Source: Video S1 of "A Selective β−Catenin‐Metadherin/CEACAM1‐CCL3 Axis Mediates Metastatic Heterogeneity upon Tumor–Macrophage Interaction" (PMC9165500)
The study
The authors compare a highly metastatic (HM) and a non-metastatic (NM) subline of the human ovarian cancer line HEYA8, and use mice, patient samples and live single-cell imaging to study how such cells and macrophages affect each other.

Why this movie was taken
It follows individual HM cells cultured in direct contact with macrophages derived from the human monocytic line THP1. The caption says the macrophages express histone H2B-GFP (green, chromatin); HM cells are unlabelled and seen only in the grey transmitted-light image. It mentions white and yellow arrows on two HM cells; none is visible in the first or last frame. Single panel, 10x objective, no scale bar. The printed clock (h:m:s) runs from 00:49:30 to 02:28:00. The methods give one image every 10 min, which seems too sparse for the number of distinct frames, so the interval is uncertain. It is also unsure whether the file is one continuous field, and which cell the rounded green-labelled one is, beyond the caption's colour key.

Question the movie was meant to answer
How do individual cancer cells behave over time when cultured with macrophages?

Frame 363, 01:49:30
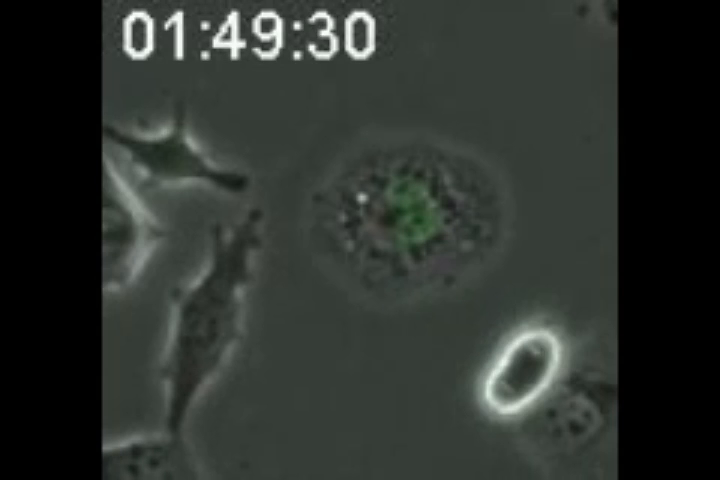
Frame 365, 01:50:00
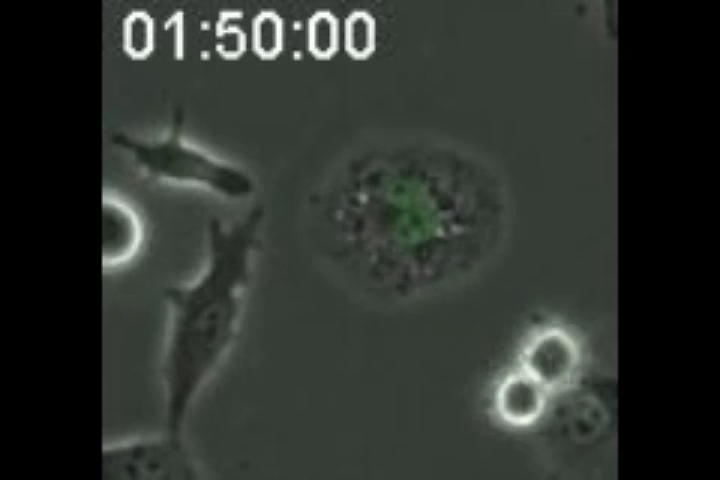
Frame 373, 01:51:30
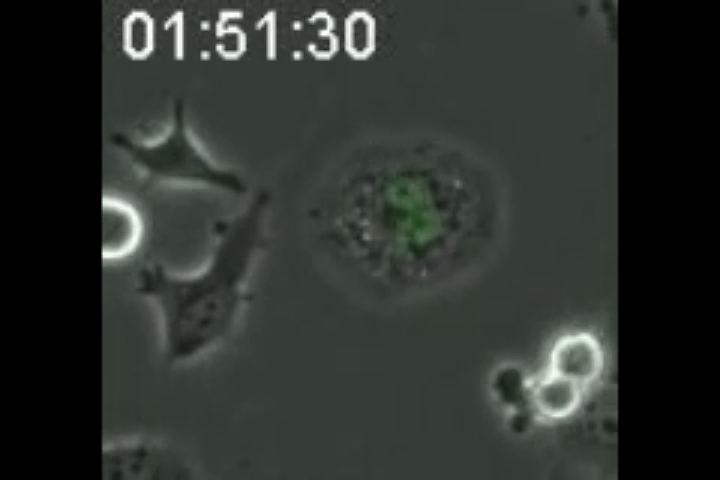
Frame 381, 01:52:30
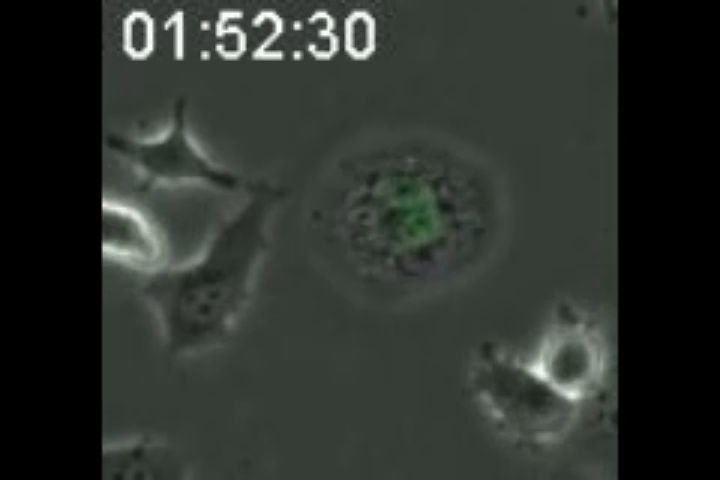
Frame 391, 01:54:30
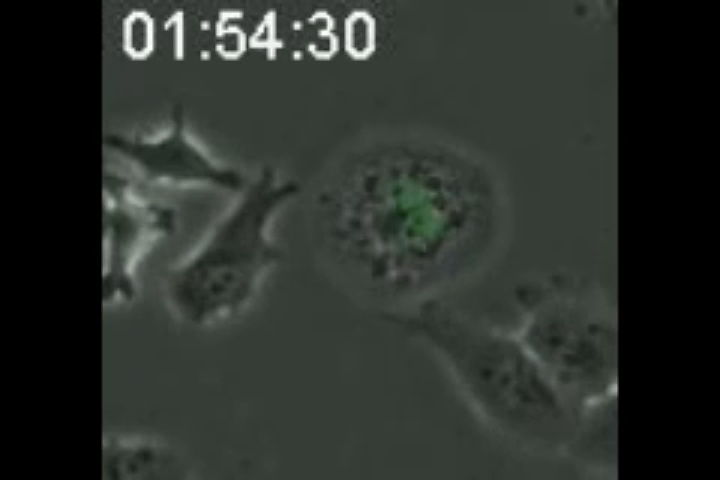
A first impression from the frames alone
Cleavage fails very late, after both daughters have re-attached and spread. Seen: the oblong cell furrows at 01:49:30 and is two bright-rimmed balls at 01:50:00. Both balls flatten, with a seam between them at 01:54:00 to 01:54:30. By 01:56:30 the seam is gone, and later one outline holds two nuclei with separate nucleoli. The seam shortened from its far end toward the notch facing the macrophage. Established: furrows that ingress fully can still regress before abscission. Inference: the failing step is bridge stability or abscission, not spindle or furrow assembly. That is a different route to polyploidy from mitotic slippage or endoreplication. The caption already calls the outcome polyploid; the late route is the part worth a second look. Fusion of fully separated sisters would look the same.

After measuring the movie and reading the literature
Dividing cancer cell splits, then seems to re-merge
In one ovarian cancer cell beside a macrophage, the dividing cell pinches into two and flattens, then the bright border between the halves fades from one end and two nuclei share one outline, as the source paper already reports for this same cell.

Limits first. This is one cell, and the test that would settle it, a membrane or midbody marker, cannot be run. A measured control also went against a firm reading: the border between two flat cells later in the movie scores 0.00-0.05 on my seam measure, no better than cytoplasm. The bright seam is therefore shown to fade; that no border remains rests on the eye and on what the nuclei do.

What is seen. The yellow-arrow cancer cell rounds, elongates (frame 363) and is two bright balls at 365. One half blebs and flattens; the other follows but is still compact at 386. A seam spans their contact then, and fades over six images: 0.94 of its length bright at 386, 0.38 at 395, 0.06 at 400. The decline survives moving the hand-placed lines. The end away from the macrophage fades first, in images 390-399. The one normal division keeps its seam (0.63-1.00), though one of those sisters is thick. Two nuclei then stay together in one outline for about 63 images, to the end. The neighbour's nucleus is separately accounted for at the right edge.

Timing. There are about 199 distinct images, at 10 min each by Methods, so the fading falls about 1.5-2 h after the two-ball stage, not minutes. Figure 3c agrees for its first labels, but its 02:20 panel misfits by 20-30 min.

Explanation. Furrow regression giving a binucleate cell is most likely (about 77%). A faint border remaining between flat sisters (12%) and fusion of separated sisters (8%) are not excluded. The furrow contradicts slippage or endoreplication for this cell. That bridge stability or abscission is what fails is untested, as is any effect of the macrophage.

Known already. The paper says of these cells that the furrow contracted, 'finally regressed', and the halves fused, citing this video. Figure 3c shows this cell as two flattening halves and then one. It adds a chromosome bridge and infers chromatin trapping. Figures 3b, 4, S2 and S4f count outcomes. Elsewhere, binucleation 4.6-12 h after anaphase was filmed in mammary cells with chromatin bridges (PMC3343085), and after re-adhesion in fibroblasts (PMC6702736).

What is left is the interval and direction of fading in one cell, which is a small addition. Interest is low.

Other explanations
1) Seam fades because both halves flatten or one slides over the other, with a border remaining: about 12%. For: flat-flat border control scores 0.00-0.05, like the lost seam. Against: that border is visible by eye while none is seen between the nuclei; the nuclei stay paired and move together to the end.
2) Fusion of fully separated sisters: about 8%. For: seam spans the full width at 383-386; the paper's word is 'fused'. Against: sisters are never seen out of contact. Phase images cannot exclude it.
3) Second nucleus belongs to the neighbour: about 3%. Against: neighbour's nucleus goes to the right edge by 376 while both daughters are visible at 386-395, with a separate bright border on that side.
4) Mitotic slippage or endoreplication as the route of this cell: contradicted by the visible furrow.
5) Tumour-macrophage fusion: not seen; the macrophage keeps its own border and its green nucleus.

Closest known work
PMC9165500 (source; opened): same cell, same event, same reading; leaves only timing and direction unmeasured.
PMC3343085 (opened at passages), nearest other paper: human mammary epithelial cells with chromatin bridges ingress furrows on time, then regress to binucleate cells 4.6-12.0 h after anaphase onset (n=3 binucleating cells). Same late route; differs in cause (telomere dysfunction or bleomycin), later timing, no macrophages.
PMC6702736 (opened at passages): detached fibroblasts stalled before abscission; some become binucleate by furrow regression after re-adhesion. Same stage and link to re-attachment; differs in prior suspension.
PMC8322210 (opened at passages): PRL3-overexpressing CHO cells appear to complete mitosis but fail to separate.
PMC2876040 (opened at passages): cytokinesis failure via GpIb-alpha; less close.
PMC8699595, PMC5192180 (abstracts only): abscission checkpoint.
Left as new: direction and interval of seam loss in one cell.

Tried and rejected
Rejected: irregular splicing (frames repeat in a regular 3-5-1 pattern); hand-placement as the cause of the decline (jitter test); neighbour's nucleus; literal clock reading, about 5-6 min (Methods and Fig 3c), with the 02:20 label misfit noted.
Not rejected: loss of contrast on flattening. The first control (white-arrow sisters) argued against it, but the flat-flat border control failed to exceed background, so I lowered the main explanation from 85% to 77% and the observation to partly confirmed. The macrophage border scored 0.51-0.79 at 404-409, so the measure does detect borders of thicker cells.

